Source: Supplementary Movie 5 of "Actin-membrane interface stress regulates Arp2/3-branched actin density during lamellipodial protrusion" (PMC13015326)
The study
The authors follow labelled Arp2/3 complex, which makes branched actin, in cultured mouse fibroblasts, and ask how adhesion, signalling and mechanical conditions affect it at the cell edge.

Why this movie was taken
It tests local activation of Rac, a GTPase upstream of Arp2/3, in a cell probably on poly-L-lysine-coated glass, which does not engage integrins. The cell is a 4HT-treated Arpc2 knockout re-expressing Arpc2-HaloTag. Left panel: Tiam1-DH/PH-TagRFPt-SspB, the Rac activator that light is designed to recruit to membrane-anchored iLid (not shown). Right panel: Arpc2-HaloTag with JF646, reporting Arp2/3, same field. The yellow dashed oval, drawn on the first frame only, marks where 405 nm light is given between frames, starting shortly after filming begins. The clock runs from 00:00 to 14:15, apparently min:s. No scale bar is visible in the frames supplied.

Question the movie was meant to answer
What happens to the activator, the Arp2/3 signal and the cell edge in and around the lit region, compared with the rest of the cell?

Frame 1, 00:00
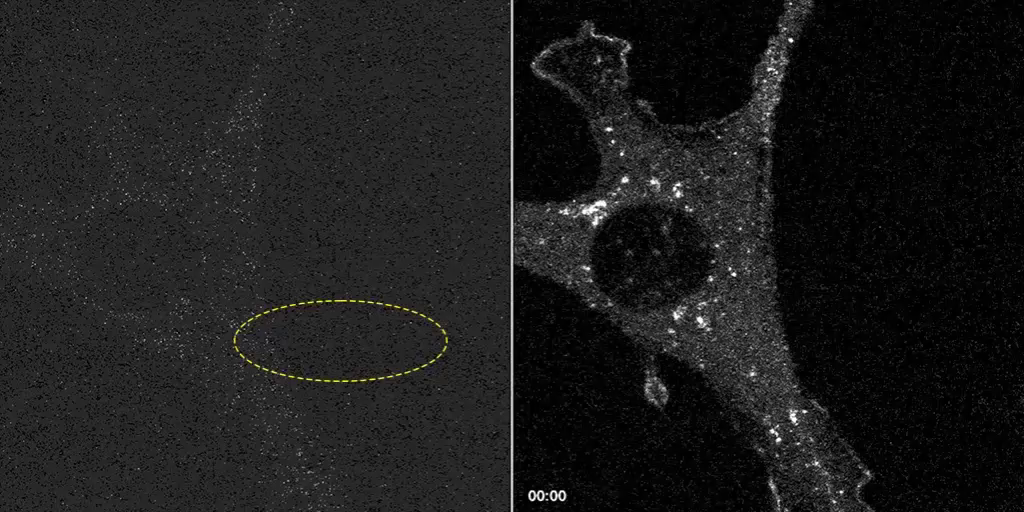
Before light, this fibroblast keeps its branched-actin machinery switched on at only a few places along its edge. Arpc2-HaloTag, standing in for the Arp2/3 complex, lines the rim of the fan-shaped protrusion beyond the nucleus and some edges of the opposite process, while the long, smooth, concave flank between processes has no comparable rim. Such flanks are typically held by contractile actin bundles and membrane tension, though neither is labelled here. The rest of the complex is mostly a diffuse cytoplasmic pool, largely excluded from the nucleus; bright perinuclear puncta are probably endosomes, where WASH activates Arp2/3 in other cells.

Normally, GTP-loaded Rac activates the WAVE complex, which turns on Arp2/3 to nucleate branches on existing filaments; their growth pushes the membrane outward. Integrin adhesions usually feed Rac and anchor that network, but poly-L-lysine, if that is the substrate, holds the cell mainly by charge.

The experiment bypasses upstream cues by recruiting the Tiam1 catalytic module to the membrane. Its signal is now faint and diffuse, without clear edge enrichment, as expected before recruitment. The target area straddles the quiet flank and bare glass beyond, so it tests whether local Rac activation can start Arp2/3 assembly and protrusion there.

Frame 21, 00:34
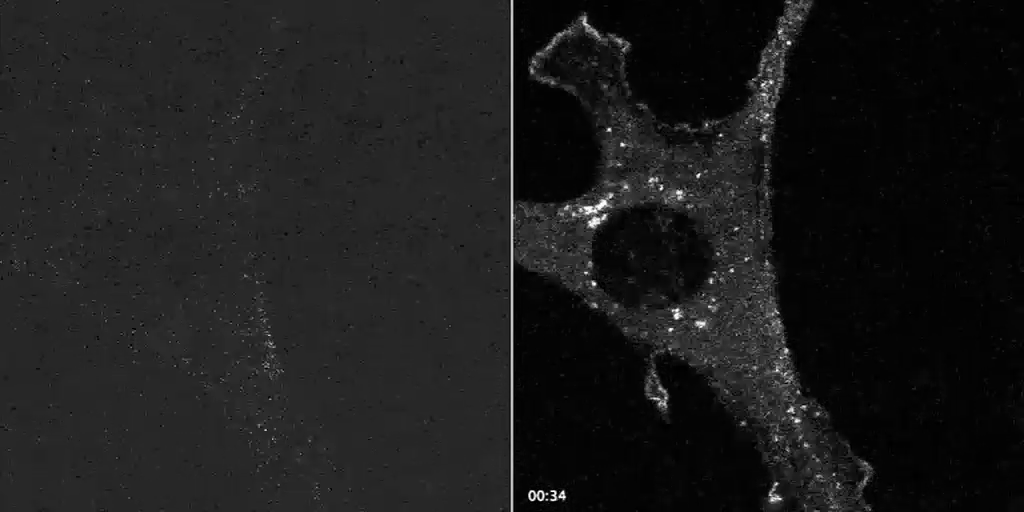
Light is now pulling the Rac activator onto the membrane of the quiet flank. Tiam1-DH/PH was diffuse at first, begins to rise at the targeted edge at 00:20, forms a distinct line by 00:23, and is still concentrated there at 00:34. Recruitment within seconds fits iLid chemistry: light uncages a peptide that captures SspB-tagged protein already in the cytoplasm, so no synthesis is needed. Some signal lies just beyond the target along the edge, perhaps because lit iLid diffuses in the membrane.

Arp2/3 follows almost at once. Arpc2 along the same stretch starts to rise by 00:23 and, by 00:34, has gone from about three quarters of the nearby cytoplasmic level to slightly above it, while the unlit flank closer to the fan does not change. The gain appears as fine, crowded puncta rather than a continuous rim. Rac loading, WAVE activation and branch nucleation can therefore take only seconds here, although this reports Arp2/3 arrival, not filament growth, and the edge has not advanced. The fan far from the light keeps its Arp2/3 rim, so any early drain on the shared pool is too small to see.

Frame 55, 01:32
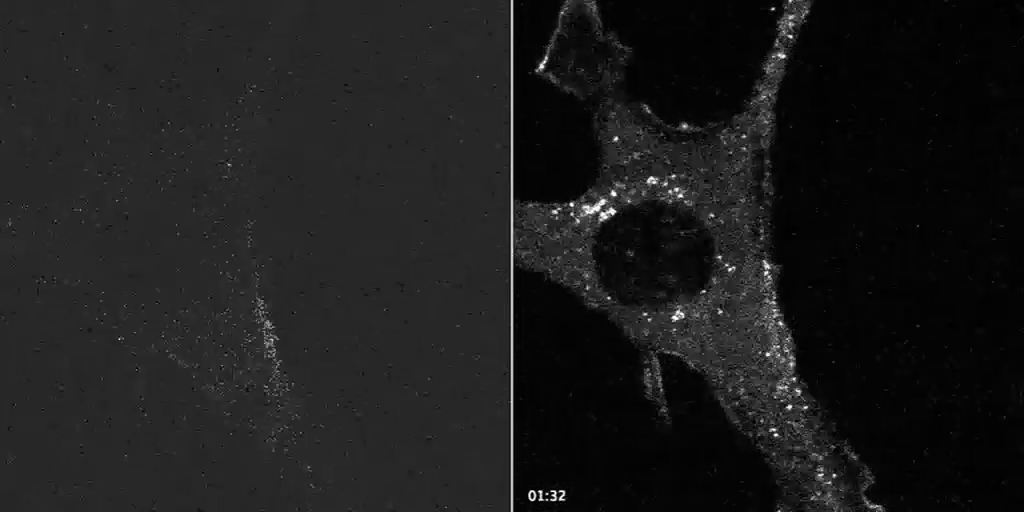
The lit flank has had Arp2/3 at its edge for most of this interval, yet it has barely protruded. Arpc2 at the membrane is close to its plateau by about 00:40 and changes little afterwards; what develops is depth, as the crowded puncta extend inward into a patchy, grainy band that is obvious from about 01:15. Tiam1-DH/PH stays concentrated there, and its line becomes denser and somewhat longer by 01:32, as expected if repeated light pulses keep replacing iLid that reverts in the dark. The smooth contour is turning slightly irregular, with small bumps at most.

The slow step is thus outward movement rather than recruitment: the activator and Arp2/3 took seconds to tens of seconds, but a minute of edge Arp2/3 has produced almost no advance. Probably the new network must become dense enough to push against the tension of a concave edge; weak anchorage could also let it slip rearward instead of advancing the membrane.

Elsewhere, the fan narrows while its tip extends out of view, keeping a strong rim on one side, and the small loop below the nucleus collapses into a thinner, dimmer strand. Competition for Arp2/3 could contribute, but ordinary protrusion turnover explains both equally well.

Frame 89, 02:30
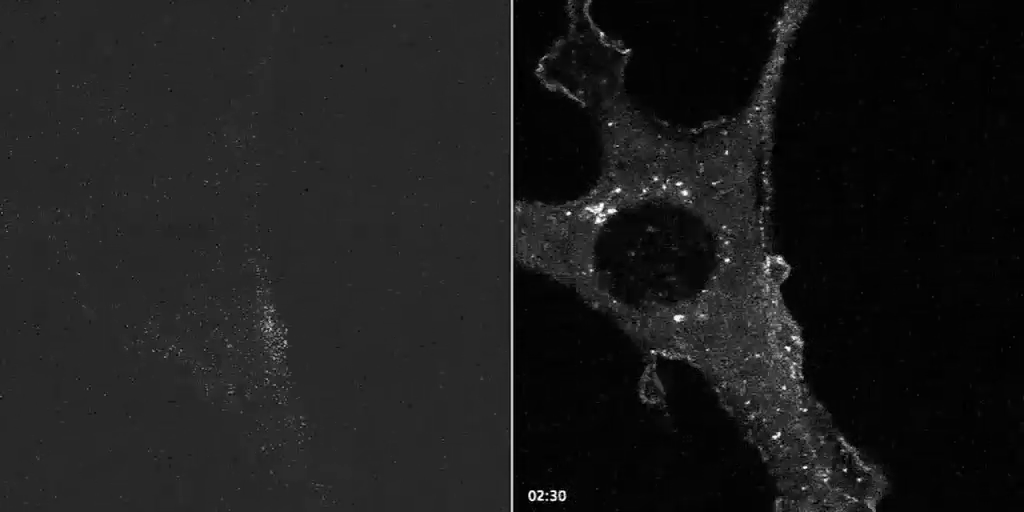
The lit flank has begun to protrude, but in separate small outgrowths rather than one broad lamellipodium. A bump near the upper end of the Tiam1-DH/PH zone emerges by 01:42 and enlarges over roughly 40 seconds into a rounded lobe. Arpc2 outlines this lobe around a dimmer interior, favouring an actin-driven ruffle or small lamellipodium over a simple pressure-driven bleb. Farther along the flank, the edge bulges outward less, with patchy Arp2/3. Thus, similarly recruited stretches respond unequally, probably because local tension, WAVE supply or anchorage differs.

Tiam1-DH/PH stays concentrated here but broadens from a line into a band by 02:30. It probably follows the spreading or folding membrane, so added membrane may contribute to its signal.

Elsewhere, the fan keeps its Arp2/3 rim, the lower process grows a rimmed edge beyond the strongest Tiam1 signal, and the shrunken strand below the nucleus reopens into a loop. Active edges away from the light argue against strong Arp2/3 depletion so far.

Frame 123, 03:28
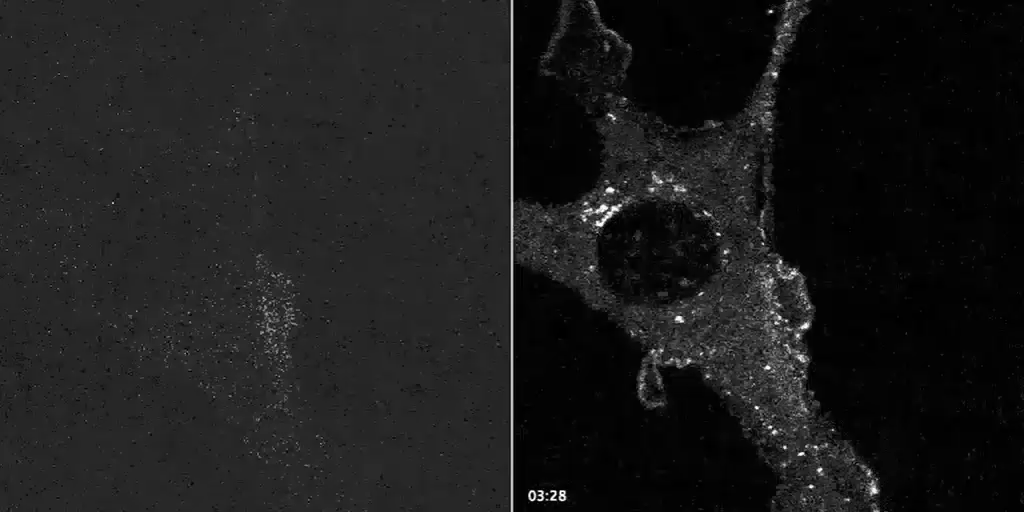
The separate outgrowths on the lit flank are joining into one small, lamellipodium-like protrusion. The upper lobe widens and extends along the flank toward the next bulge; by about 03:01 they share a continuous, scalloped edge. The flank is still gaining ground at 03:28, when its margin averages nearly a fifth of a nuclear diameter beyond its starting line. Arpc2 marks this edge unevenly, while a grainy band remains near the former cell margin and the area between stays dim. That suggests a thin sheet with branch assembly at its front; the inner band could be older network, a fold or fresh assembly at the base.

Tiam1-DH/PH broadens into the same bulge, so the new membrane still holds the activator, though spread over a wider area. Farther along, the flank advances less despite some Tiam1 signal, so activator recruitment alone does not set protrusion.

The distant fan's Arpc2 rim is clearly weaker by 03:28 even relative to the cytoplasm, and the slender process above the flank is about a quarter thinner than at the start. Both could reflect competition for Arp2/3 or ordinary turnover. The loop and lower process retain Arp2/3-marked edges, so global depletion remains unlikely.

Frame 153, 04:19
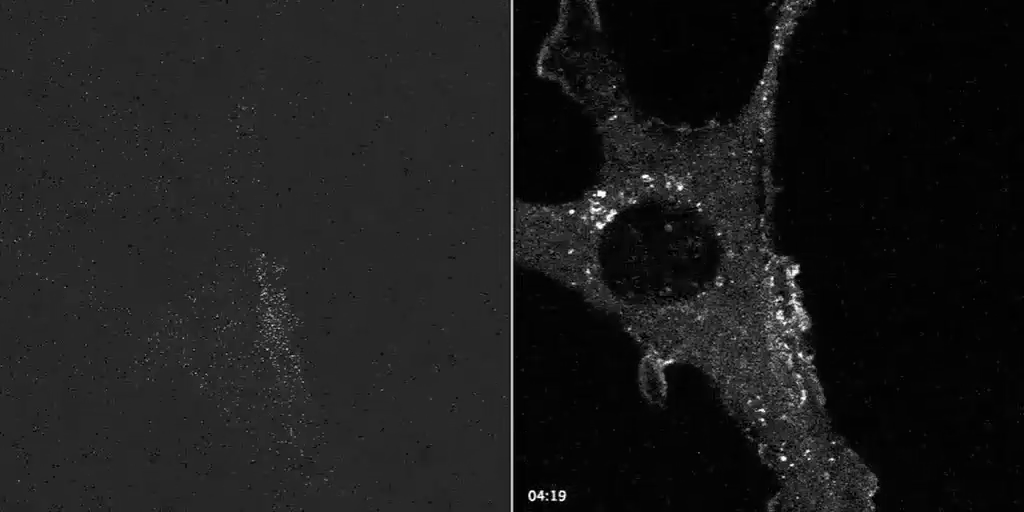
The lit flank has stopped advancing as a whole: its first lobe is folding back while the stretch that lagged moves out. The upper lobe holds its reach until about 03:55, then its outer edge draws inward and the dim interior narrows, bringing the Arpc2-marked margin close to the inner band. Arpc2 there becomes brighter and clumpier, so Arp2/3 has not simply been lost. Probably the sheet is folding or its network is being compacted by rearward flow, as weak anchorage would allow, though lifting membrane can also concentrate the signal.

Farther along, patchy Arpc2 edges strengthen and the margin advances, so the most active site is shifting within the activated zone. Tiam1-DH/PH is still enriched across that zone, but at the edge it has fallen to little more than half of its highest level, reached before 03:00. Spreading over new membrane and bleaching could account for this, yet a weaker Rac input may also contribute to the fold-back.

Away from the light, the fan loses its lobe on one side but keeps the opposite rim, while the lower process's rim weakens. Competition for Arp2/3 is more plausible than before, but ordinary turnover still fits, and the loop persists.

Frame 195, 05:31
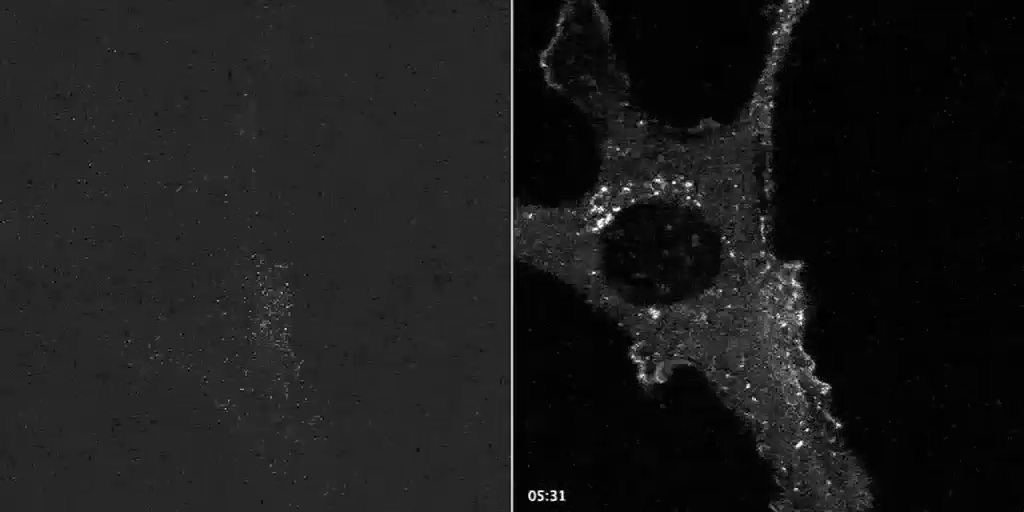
The lit flank has settled into short cycles of protrusion and withdrawal that hold earlier ground but add little. Its margin still averages about a quarter of a nuclear diameter beyond the starting line. The upper lobe, which was folding back at 04:19, reopens with an Arpc2-marked margin by 04:33 and rounds out by 04:57, so that retraction was not terminal. The lagging stretch beyond it pushes out its own Arpc2-outlined lobe, then loses it between 04:57 and 05:07, leaving clumps and a ragged, thin edge by 05:31.

Tiam1-DH/PH still occupies the zone when this second lobe collapses, and it shows no drop at that moment, so sudden loss of activator is an unlikely trigger. Its edge signal is now only about half of its early peak, however, so weaker Rac input could make networks less stable. Rac activation probably keeps starting branched networks that are poorly held, so tension and rearward flow fold them back; local inhibition or network turnover could do the same.

Away from the light, the loop below the nucleus shortens into a compact, Arpc2-rich ruffle, and the fan keeps its rim on one side. This weakens the case for Arp2/3 competition.

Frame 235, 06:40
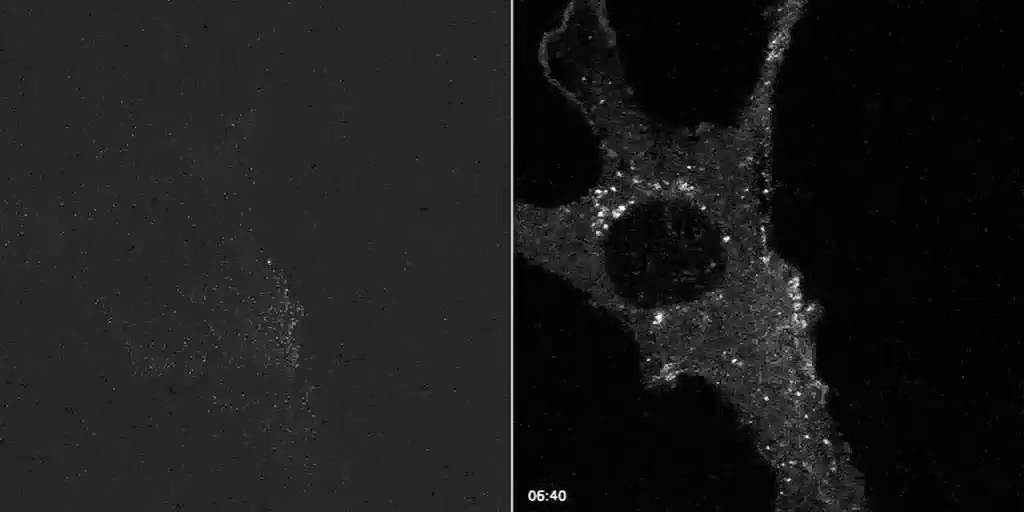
The lit flank is losing its Arp2/3 enrichment while its membrane, on average, holds position. The upper lobe keeps a rounded, Arpc2-lined front until about 05:55, then flattens; farther along, a rim that was distinct at 05:45 breaks into puncta by 06:05. Over the whole flank, edge Arpc2 drops by about a quarter and is close to the cytoplasmic level by 06:12. What remains is gathered into clumps along the margin by 06:29, with a small, dim bump just beyond them by 06:40. The clumps are probably folded or compacted ruffle rather than a working leading edge.

Tiam1-DH/PH remains enriched along this membrane and changes little over this minute, so Arp2/3 falls without a matching loss of the activator. Declining Rac response, network disassembly or rearward flow could each explain this; Rac-GTP and actin are not shown.

Away from the light, the ruffle below the nucleus rebuilds a rim at 05:45, then clumps and fades by 06:40, while the fan keeps a thin rim. Collapse outside the target as well suggests that short-lived protrusion is usual for this cell; poor adhesion is one possible reason, but it is not measured.

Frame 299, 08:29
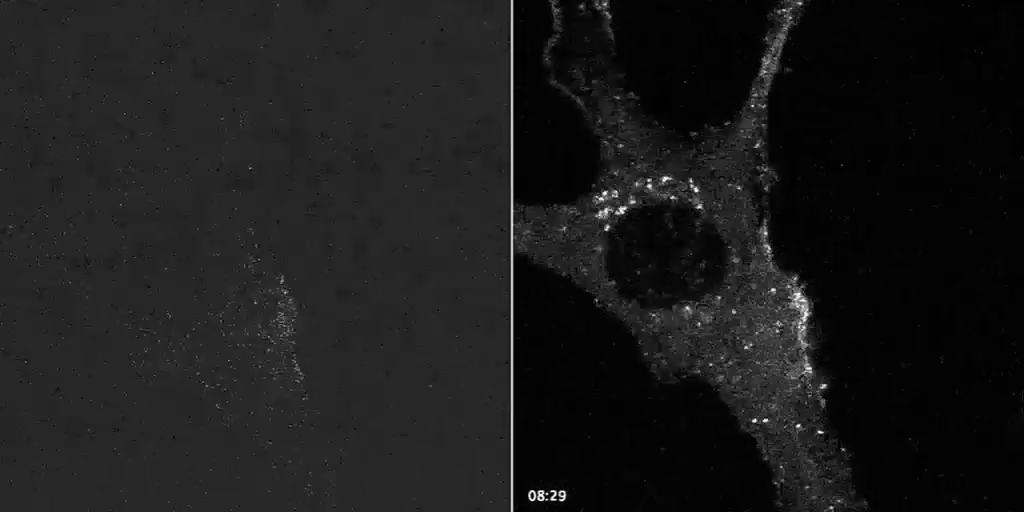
The lit flank rebuilds a dense Arp2/3 band, and the Rac activator becomes concentrated with it. Arpc2-rich folds jut from its upper part by 07:17, flatten by 07:34, push out again as a ragged fringe by 07:55, then draw back into a compact, nearly continuous band by 08:29. The clumps seen at 06:40 were therefore not an end state, since new outgrowths followed within a minute.

Tiam1-DH/PH strengthens along the middle of this margin, close to doubling between about 07:15 and 08:29, while Arpc2 in the same stretch rises by about half. More Rac input may be driving more Arp2/3, or a narrower, folded membrane may be raising both signals at once. Either way, the average margin hardly moves, so this richer network is not converted into advance; tension or poor anchorage could let it compact instead.

Away from the light, the ruffle below the nucleus reopens briefly at 07:17, then loses its distinct Arpc2 edge by 08:29. The lower process draws its margin inward, and the fan keeps only a thin rim. Competition for Arp2/3 is possible but remains unproven.

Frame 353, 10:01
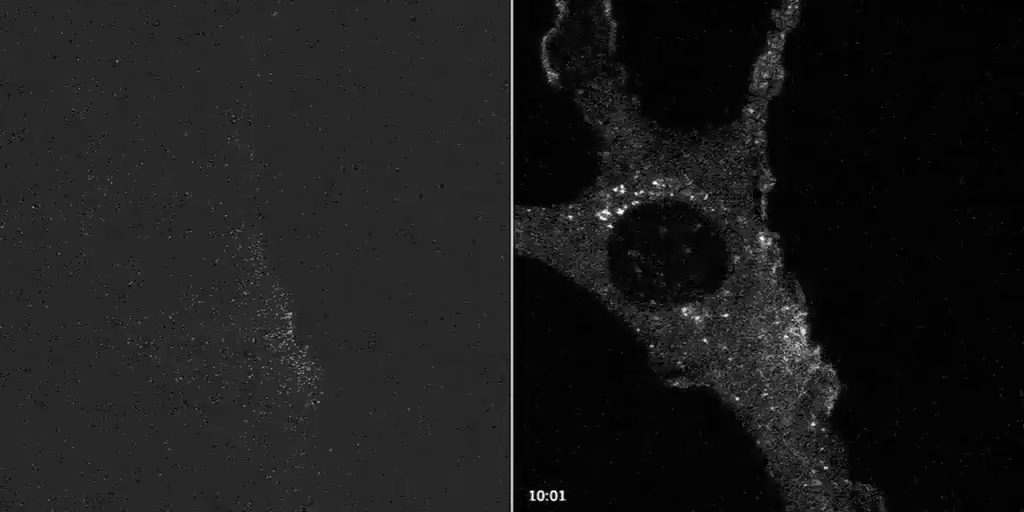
The lit flank has dispersed its dense Arp2/3 band and, within seconds, started a new outgrowth farther along. The upper ruffle sends out a ragged fringe by 09:00, then flattens. By 09:31–09:48 its Arpc2 is a diffuse, grainy haze behind a smoother edge, so the compact band at 08:29 was temporary. Network disassembly or unfolding of stacked membrane could explain this. By 10:01, an Arpc2-outlined lobe with a dimmer interior has appeared toward the lower process, where 09:48 showed almost none.

Tiam1-DH/PH stays enriched but weakens by about a quarter as the band disperses, alongside a similar fall in Arpc2. The two signals therefore rise and fall together here, through lower Rac input or because both report the same folded membrane. Tiam1 then extends into the new lobe, whose fast onset suggests a primed edge or an unfolding ruffle, rather than the slow start of protrusion after first illumination.

Away from the light, the lower process grows a rimmed lobe from about 09:17, the fan reopens a rounded rim, and the slender process above the flank thickens by 10:01. Renewed activity at several edges further weakens the case for Arp2/3 competition.

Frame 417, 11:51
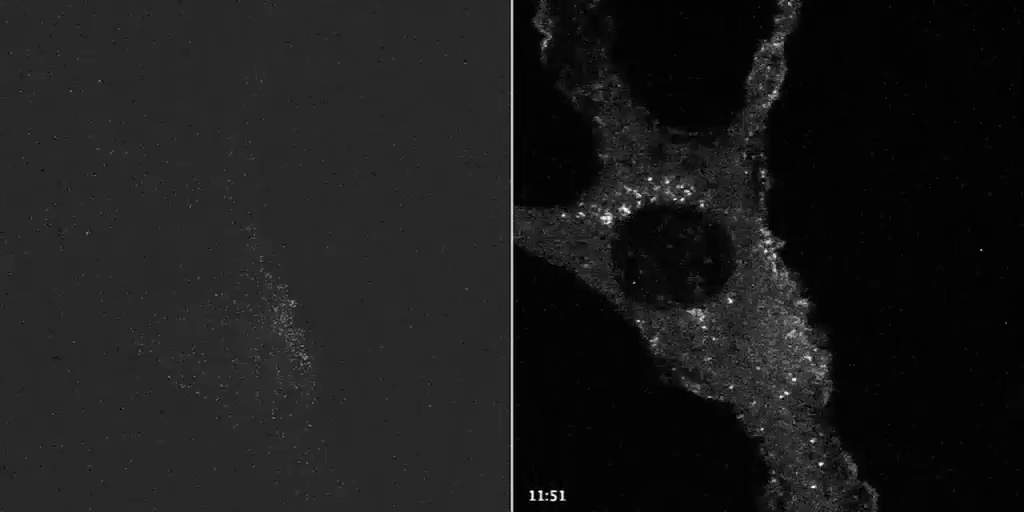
The lit flank still relocates its protrusive activity rather than building on it. The lobe near the lower process at 10:01 narrows by 10:22 and collapses into Arpc2-rich clumps by 10:39, while a new outgrowth forms nearer the nucleus. This one is already a round knob by 10:32, is largest near 10:46, and shrinks to a ragged, clumped stub by 11:17. Arpc2 marks the knob's margin and grainy interior, as a curled ruffle would, but its round, necked shape makes a pressure-driven bleb possible too. Small lobes follow at 11:34, and by 11:51 the edge carries mainly short spikes and scattered puncta.

Tiam1-DH/PH holds steady along the flank while the knob rises and falls, so activator loss is an unlikely cause of its collapse. Rac input probably leaves the zone excitable, with tension, weak anchorage or local inhibition ending each attempt.

Away from the light, the fan's rounded rim narrows to a ragged one-sided edge, the ruffle below the nucleus flattens into a smoother margin, and the lower process keeps a rim. These mixed changes do not settle whether Arp2/3 is limiting.

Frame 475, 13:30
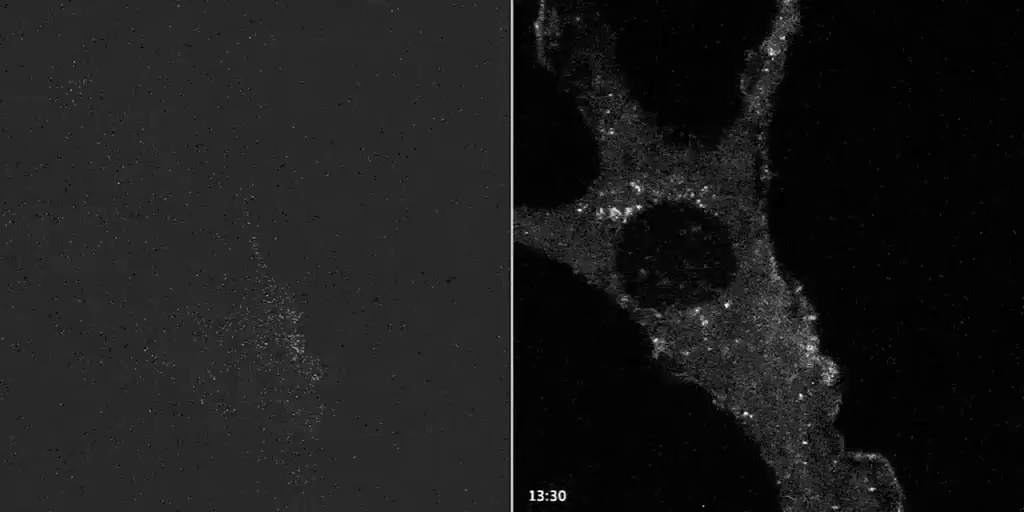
The lit flank still makes short-lived Arp2/3 ruffles, but the broadest new protrusion is now outside the strongest Rac-activator zone. An angular, Arpc2-rich outgrowth juts from the middle of the flank by 12:25, condenses into clumps by 12:42 and flattens by 13:13. At 13:30 a compact knob remains nearer the lower process, while the stretch beside the nucleus is smoother.

Tiam1-DH/PH is still enriched along this edge but fades to its weakest around 12:42–13:03, well below its level at 11:51, before partly recovering. Weaker recruitment, bleaching or spread of lit iLid could explain that, so Rac input is not constant.

Meanwhile the lower process steadily extends a rounded lobe from about 12:10, with a thin Arpc2 rim and dim interior, like a small lamellipodium. Tiam1 there stays near its pre-light level, so strong spillover is unlikely; lower tension or better anchorage could let it spread. On the opposite, unlit side, a small ruffle visible by 12:25 is gone by 13:30, and the concave edge behind the nucleus draws inward, toward the lit flank. The cell body thus shifts as a whole, not only at its stimulated edge. None of this favours severe Arp2/3 depletion.

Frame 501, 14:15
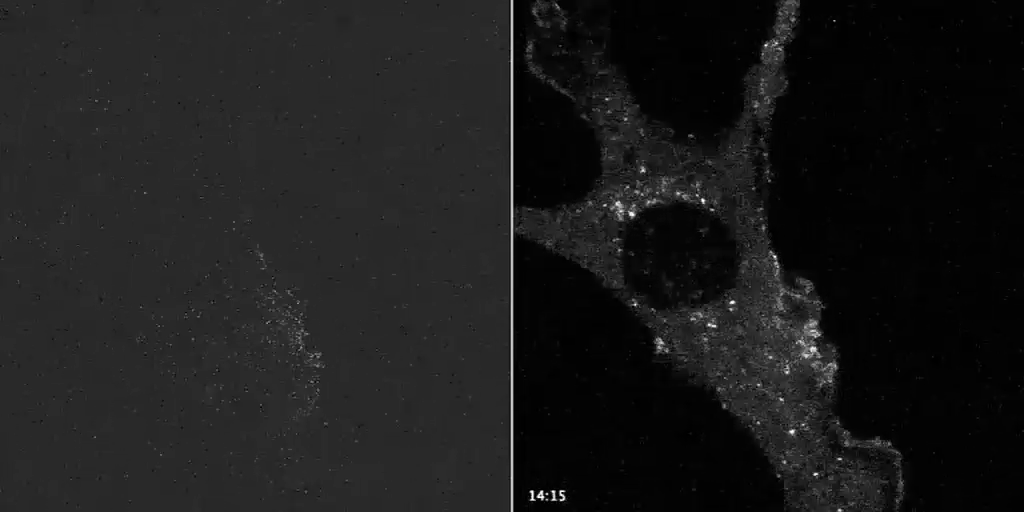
The lit flank is still responsive after almost 14 minutes, reopening an Arp2/3 outgrowth beside the nucleus, where the edge had just smoothed. A small ruffle there at 13:47 becomes an Arpc2-outlined lobe with a dim interior by 13:54 and is widest around 14:08. By 14:15 it is notched, with clumps along the adjoining edge. An Arpc2 line persists along the former margin behind it, possibly a fold or assembly at the lobe's base.

Tiam1-DH/PH still marks the flank as a fairly concentrated line, at about half of its early peak, so recruitment has weakened but not ended.

Away from the light, the fan extends a longer rim along one side and the lower process keeps its rimmed lobe, so this cell shows no severe Arp2/3 depletion. Overall, local Rac activation is followed by Arp2/3 accumulation and repeated ruffling on a quiet edge. Each lobe is short-lived, but the flank has kept a net advance averaging about a third of a nuclear diameter, most of it gained in the first five minutes. Poor anchorage could explain why no stable sheet forms, though adhesion was not measured here.

